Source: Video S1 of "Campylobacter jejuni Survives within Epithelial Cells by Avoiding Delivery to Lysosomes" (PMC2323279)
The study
The authors infect cultured epithelial cells and macrophages with the bacterium C. jejuni (wild-type strain 81-176) and ask what happens to the bacteria, and to the membrane compartment holding them, after entry.

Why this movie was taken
It is a live-cell time-lapse from the part testing markers of the endocytic pathway. Cos-1 cells (monkey kidney epithelial line) were transfected with PX-GFP (green), a GFP-tagged PX domain from a 40 kD NADPH oxidase subunit, which binds the lipid phosphatidylinositol 3-phosphate (PI3P), found on early endosomes. Bacteria were labelled before infection with the red membrane dye PKH26 and added at about 100 per cell. Green and red were filmed on an inverted fluorescence microscope and merged into one panel. There are 65 frames; no clock or scale bar is visible in the first and last frames, and the frame interval and time after infection are not stated. A white arrowhead is present in the last frame; the text does not explain it.

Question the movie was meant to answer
How does the PX-GFP signal behave in relation to the bacteria over time?

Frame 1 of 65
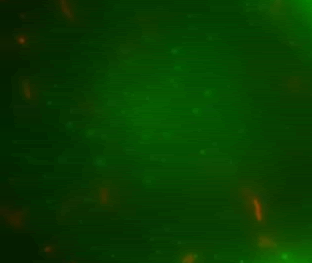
A Cos-1 cell is running its ordinary early endocytic traffic while C. jejuni lie over, beside or possibly already inside it. In mammalian cells generally, the lipid kinase Vps34, recruited by Rab5, makes PI3P on the cytosolic face of newly arrived endocytic vesicles, and PI3P then recruits proteins that drive fusion and sorting. PX-GFP reads out that lipid: unbound probe fills the cytosol, and bound probe marks PI3P-bearing membranes. Here the cell shows both pools, a diffuse haze, strongest where the cell is probably thickest, and scattered small puncta that are most likely early endosomes. Neighbouring cells at the corners glow more strongly, probably because they express more probe.

The PKH26-labelled bacteria appear as short rods or blurred patches, mostly toward the cell's periphery. One rod near the lower right is sharp, while others are out of focus and so lie at different heights; this view cannot separate internalised bacteria from attached ones.

The experiment asks whether a compartment holding a bacterium acquires PI3P, as it should if it meets the early endocytic pathway, and for how long. At this moment no bacterium has a clear PX-GFP rim. Those in view may be still outside, not yet at the PI3P stage, or past it.

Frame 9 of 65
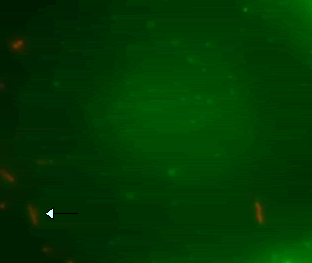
Bacteria are still arriving and settling at the cell's edge, and the compartment marker has not yet clearly been recruited to any of them. Most rods near the thin left margin change place or vanish between frames, as expected of unattached bacteria swimming with their flagella or drifting in the medium. The lower-right rod instead stays put with only slight tilting, so it is probably tethered to a cell or already internalised.

The arrow now picks out a rod at the lower-left margin that came into view only in the previous frame and has since tilted and shifted slightly. It may be an early stage of adhesion or uptake, but two frames are too few to show that it has attached. It has no distinct PX-GFP rim, so there is no evidence yet of PI3P around it. Another rod briefly had faint PX-GFP puncta alongside, which could be endosomes close by or lying at another depth.

The cell's own endosomes keep moving. More puncta, a few ring-like, sharpened and then faded, but focus also changed, so this does not show a rise and fall in PI3P.

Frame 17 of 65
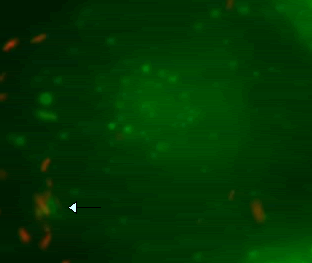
Two bacteria have now met PI3P-positive membrane, the first lasting PX-GFP associations in this movie. Beside the arrowed rod a round PX-GFP patch appears two to three frames into the interval and stays there, becoming broader and partly overlapping it as other rods crowd in. In other cells, phagosomes acquire PI3P soon after they seal, as Rab5 and Vps34 act on the new membrane, so this bacterium is probably entering or has just entered. The signal is lopsided rather than a closed rim, so an endosome or macropinosome docked alongside also fits.

Further along the same margin, a second, very weakly PKH26-labelled bacterium gains a fuller coat. Its faint rod is visible first, with almost no PX-GFP; the probe then rises severalfold along its whole length while its PKH26 stays constant, so better focus alone does not explain the gain. The coated rod turns from upright to crosswise. A large round PX-GFP compartment beside it contains no PKH26 and could be a macropinosome. The lower-right rod still lacks a rim, so recruitment is selective.

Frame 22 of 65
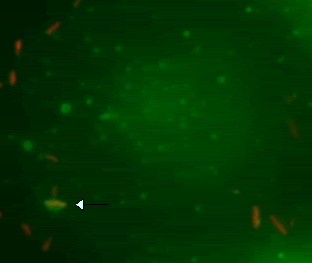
The arrowed bacterium now appears to be inside a PI3P-positive compartment. The PX-GFP beside it first resolves into a small round vesicle, faintly ring-like, against one end of the rod. Within about one frame that separate vesicle is gone and PX-GFP lies along the rod's whole length, several times brighter over the rod than a few frames before and clearly wider than it. The vesicle probably fused with a phagosome around the bacterium, though the phagosome could have enclosed the rod and gained its own PI3P as the vesicle left or went out of focus. PX-GFP stays with the rod as it swings round, which argues against chance overlap, but the coat bulges on one side. The rod touching it and the lower-right rod still lack clear rims, so recruitment remains selective.

The weakly labelled bacterium travels in its PX-GFP compartment from the margin toward the cell centre, about three bacterial lengths in these five frames and fastest at the end, its faint PKH26 core moving with the coat. The round compartment follows about one length. Dynein probably hauls them along microtubules, as reported for internalised C. jejuni (PMC10027602).

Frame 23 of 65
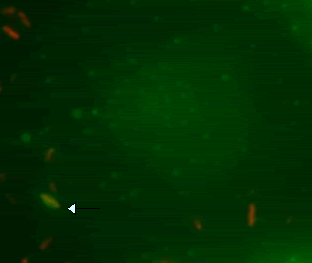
The arrowed bacterium keeps its PI3P-positive compartment as the two turn together. The rod swings from crosswise to a shallow diagonal, about 30 degrees, and PX-GFP still runs along its length. This strengthens the case for membrane wrapped around or firmly attached to the bacterium, rather than an endosome passing at another depth. The bulge on one side is now slight, perhaps because slack membrane has tightened around the rod, but a focus change could do the same.

PX-GFP haze falls by about a quarter at once in this cell and its neighbours. Gradual bleaching or PI3P turnover would not do that in one frame, so recording was probably interrupted or illumination changed. The coat loses less than the haze and the endosomes, so this is no sign of PI3P loss.

The smaller rod beside it and the lower-right rod are still without clear rims. Adhesion or proximity alone therefore does not seem enough to recruit the probe. The larger round compartment jumps further inward, consistent with microtubule transport, though more time than usual may have passed. The weakly labelled bacterium's compartment can no longer be identified with confidence and may be out of focus.

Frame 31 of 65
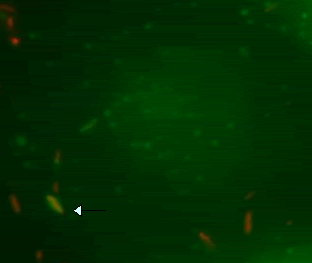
The arrowed bacterium's compartment keeps its PI3P. PX-GFP follows the rod through repeated tilts at essentially constant brightness, so Vps34 is probably still replenishing the lipid on a membrane that has not yet matured beyond the early stage. The coat sits slightly to one side, but so does PX-GFP on the other infected compartment, so channel misalignment may explain it. The rod stays near the margin, so gaining PI3P has not led to prompt inward transport.

A bare bacterium a little further along that margin now seems to be contacting endosomes. A PX-GFP punctum repeatedly sits against it, even as the rod tips nearly end-on and lies back down, and ends overlapping its lower end. This resembles the arrowed rod before its full coat, but docking or fusion is not established.

The weakly labelled bacterium's compartment reappears almost at once, so its earlier disappearance was probably a focus effect rather than PI3P loss. It now pivots and jogs back and forth with no net inward movement, and the faint PKH26 core turns with the coat, as expected of an enclosed bacterium. The larger round compartment dims and can no longer be followed; maturation, fusion or focus could explain that.

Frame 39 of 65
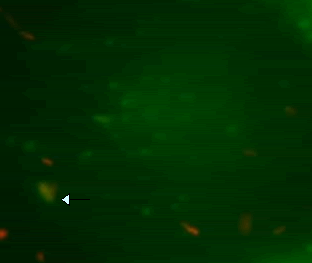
The arrowed bacterium keeps its PI3P-positive compartment, so the compartment has still not visibly matured past the early endosomal stage. PX-GFP stays along the rod, then remains mixed with the PKH26 signal when both broaden into a patch. The lower-right rod and many endosomes blur at the same time, so this is probably defocus rather than swelling, and the neighbouring small rod may now be merged into the patch. Over the last few frames the patch also shifts nearly one bacterial length along the margin and slightly outward, while the lower-right rod does not follow.

The bare bacterium further along gains no coat, which weakens the earlier suggestion that it was following the arrowed one. Its PX-GFP punctum shifts from the rod's end to its side and then separates, and the rod swings round without a rim. It sharpens as the endosomes blur, so it may lie at another height, possibly still on the cell surface. Brief endosome contact is evidently not enough for lasting PI3P acquisition.

The weakly labelled bacterium keeps its PX-GFP coat and faint PKH26 core while pivoting, and ends well under one length further inward. A round compartment at the margin also persists, unchanged by bacteria passing close by.

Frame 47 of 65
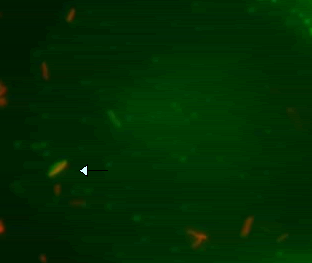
The arrowed bacterium's compartment has started to move inward while keeping its PI3P. The rod pivots almost in place at first, then in the last few frames shifts about one bacterial length along the margin and toward the cell centre, with PX-GFP still along its length and as bright as when the coat formed, although the cell's haze has faded. The lower-right rod barely moves, so this is not field drift; intermittent dynein pulling is likely, though local membrane or cytoplasmic flow could also do it.

As focus improves, the broad patch resolves into a coated rod and the separate small rod. The coated rod leaves the small, rimless one behind, so the two probably never shared a compartment. The bare bacterium further along meets the coated rod's upper end and can no longer be separated from it, perhaps through overlap.

The weakly labelled bacterium turns steeply in its PX-GFP compartment with little travel. Its faint PKH26 core turns with the coat, so a bacterium, rather than an empty tubule, gives the compartment its stiff shape. Bacteria clustering near the lower margin remain without rims, so crowding alone does not recruit the probe.

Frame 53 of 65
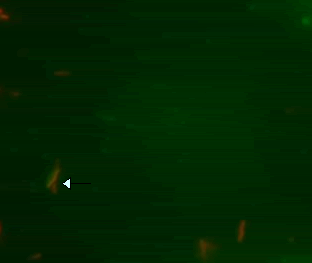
The arrowed bacterium's compartment still carries PI3P, but its inward movement has stalled and partly reversed. The coated rod tilts within the first frame, then slips back along the margin, ending about half a bacterial length from where it began. This weakens the case for sustained dynein transport; intermittent pulling or local membrane and cytoplasmic movement fits better. A rimless rod protrudes from its upper end, probably the bare bacterium it met before, while another touches its lower end, probably the small rod thought left behind. PX-GFP stays with the middle rod, so the three bacteria cluster without evidence of a shared PI3P-positive vacuole.

PX-GFP drops abruptly twice, in the first and last frames of this stretch, by about a fifth to a quarter in all cells at once. Such steps point to interruptions or illumination changes in the recording; the coat's fall in the last step is of similar size, so it shows no selective PI3P loss. The weakly labelled bacterium pivots early, travels little, and nearly disappears in the last frame, losing PX-GFP and PKH26 together while the lower-right rod sharpens. The focal plane has therefore shifted, and neither compartment can be said to have lost PI3P or matured.

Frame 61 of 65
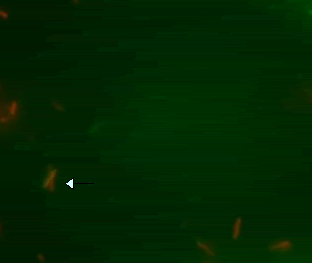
The arrowed bacterium still holds its PI3P-positive compartment, so it has not visibly matured past the early endosomal stage. PX-GFP stays along the same rod as the clustered bacteria shift against each other, then dims late without disappearing. Its PKH26 dims in the same frames while the cell's haze holds steady, so a change of focus or overlap is likelier than PI3P loss. The cluster's slight net shift is similar to that of the lower-right rod, so it is no evidence of transport.

The weakly labelled bacterium's compartment regains contrast, and its faint PKH26 core returns with the coat, which makes focus the likeliest reason for its near-disappearance and argues against PI3P loss then. It turns steadily in one direction through well over a quarter turn, with little travel, keeping its straight shape for most of the turn. That rigidity fits the enclosed bacterium; uneven motor pulling or bacterial motility could turn it. It is fainter again at the end.

Other bacteria come and go along the margin, one passing close to the cluster, without gaining lasting rims. The lower-right rod also remains bare, so PI3P acquisition is still confined to few compartments.

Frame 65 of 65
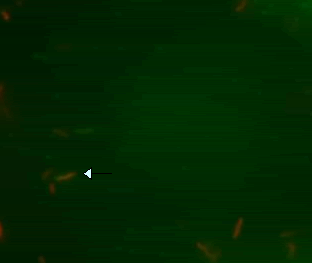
The arrowed bacterium breaks from the cluster and takes its PI3P-positive compartment with it. After one quiet frame it swings from steep to nearly crosswise and shifts more than half a bacterial length inward, then only rocks. PX-GFP stays along its length, about three times what the equally PKH26-bright lower-right rod shows, while the two rods left behind show no clear rims. This is strong evidence that the PI3P-bearing membrane belongs to this bacterium alone, not to a shared vacuole. The signal is now no wider than the rod, so the membrane may fit it closely, or the outer part of the coat may be too dim to see. The lower-right rod stays still and bare, so the move is not field drift; a brief dynein pull, local cytoplasmic flow or the bacterium's own motility could explain it.

The weakly labelled bacterium's compartment turns further, stays straight and slips slightly outward, with a trace of PKH26 still in it. A rimless bacterium ends up beside it, again without gaining the probe.

PI3P thus persists on the arrowed compartment to the end, dim but present. Without a time scale or late markers, the movie cannot show whether maturation is delayed or where the compartment goes next.

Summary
Host cells place PI3P on newly internalised membranes, where it recruits proteins for fusion and sorting. PX-GFP binds this lipid and marks scattered endosomes, most clearly in the first half. The frame interval is unknown, so times are frame numbers.

At frame 1 no *C. jejuni* has a clear PX-GFP rim. The arrowed bacterium appears at the thin margin at frame 8, still bare. PX-GFP gathers beside it from frames 11–12 and forms a small PI3P-positive vesicle at its end (frames 18–19). At frame 20 the vesicle is gone and PX-GFP lies along the whole rod, probably by fusion with a new phagosome. The coat then turns with the bacterium and follows its shifts near the margin. By frame 65 the rod has left two rimless neighbours, carrying faint residual PX-GFP.

A second, weakly PKH26-labelled bacterium gains a coat between frames 12 and 17, moves inward by frame 22, then mostly pivots. Most other bacteria stay bare. PX-GFP drops in single-frame steps in all cells at frames 23, 48 and 53, which suggests interruptions or illumination changes in the recording.

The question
PX-GFP is recruited to bacteria and then stays with them. It is absent from the arrowed bacterium at frame 9, accumulates beside it from frames 11–12, lies along it from frame 20 and moves with it to the end. On the weakly labelled bacterium it rises severalfold while PKH26 stays constant. This supports early acquisition of PI3P by the membranes around both, and so contact with the early endocytic pathway. It agrees with reports of the early endosome protein EEA-1 on new *C. jejuni* vacuoles (PMC10027602). Most other bacteria, including the lower-right rod, gain no lasting signal; they may be outside the cell.

Loss is not shown. The arrowed coat is as bright at frame 47 as at frame 22. By frame 65 it has fallen to about 40% of its frame 22 brightness, but so has the cytosolic haze above background. Two examples, no time scale and no test of internalisation prevent conclusions about frequency, duration or later maturation.

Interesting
1. The rod-shaped PX-GFP compartment contains a faint, bacterium-length PKH26 core that turns with it, whereas nearly all round endosomes show none. It therefore probably holds a bacterium that labelled poorly or lost dye, and red-only counts could miss such compartments. Confidence is high for the core, moderate for its cause. Constitutively fluorescent bacteria or correlative electron microscopy would test it.

2. The arrowed coat bulges on one side just after it forms (frames 21–22). The phagosome may be loose there, or hold recently added endosomal membrane. Later asymmetry is slight and similar on both infected compartments, so channel offset could explain much of it. Confocal stacks with a general membrane marker and electron microscopy would test the early bulge.

3. The two PI3P-positive compartments move differently. The weakly labelled bacterium travels about three bacterial lengths inward in five frames (17–22); the arrowed one mainly pivots and makes short, partly reversed shifts near the margin. Dynein engagement, tethering or bacterial motility could differ. The motion is clear, the mechanism a guess. Compare nocodazole, dynein inhibition and paralysed-flagella bacteria added with centrifugation to restore contact.

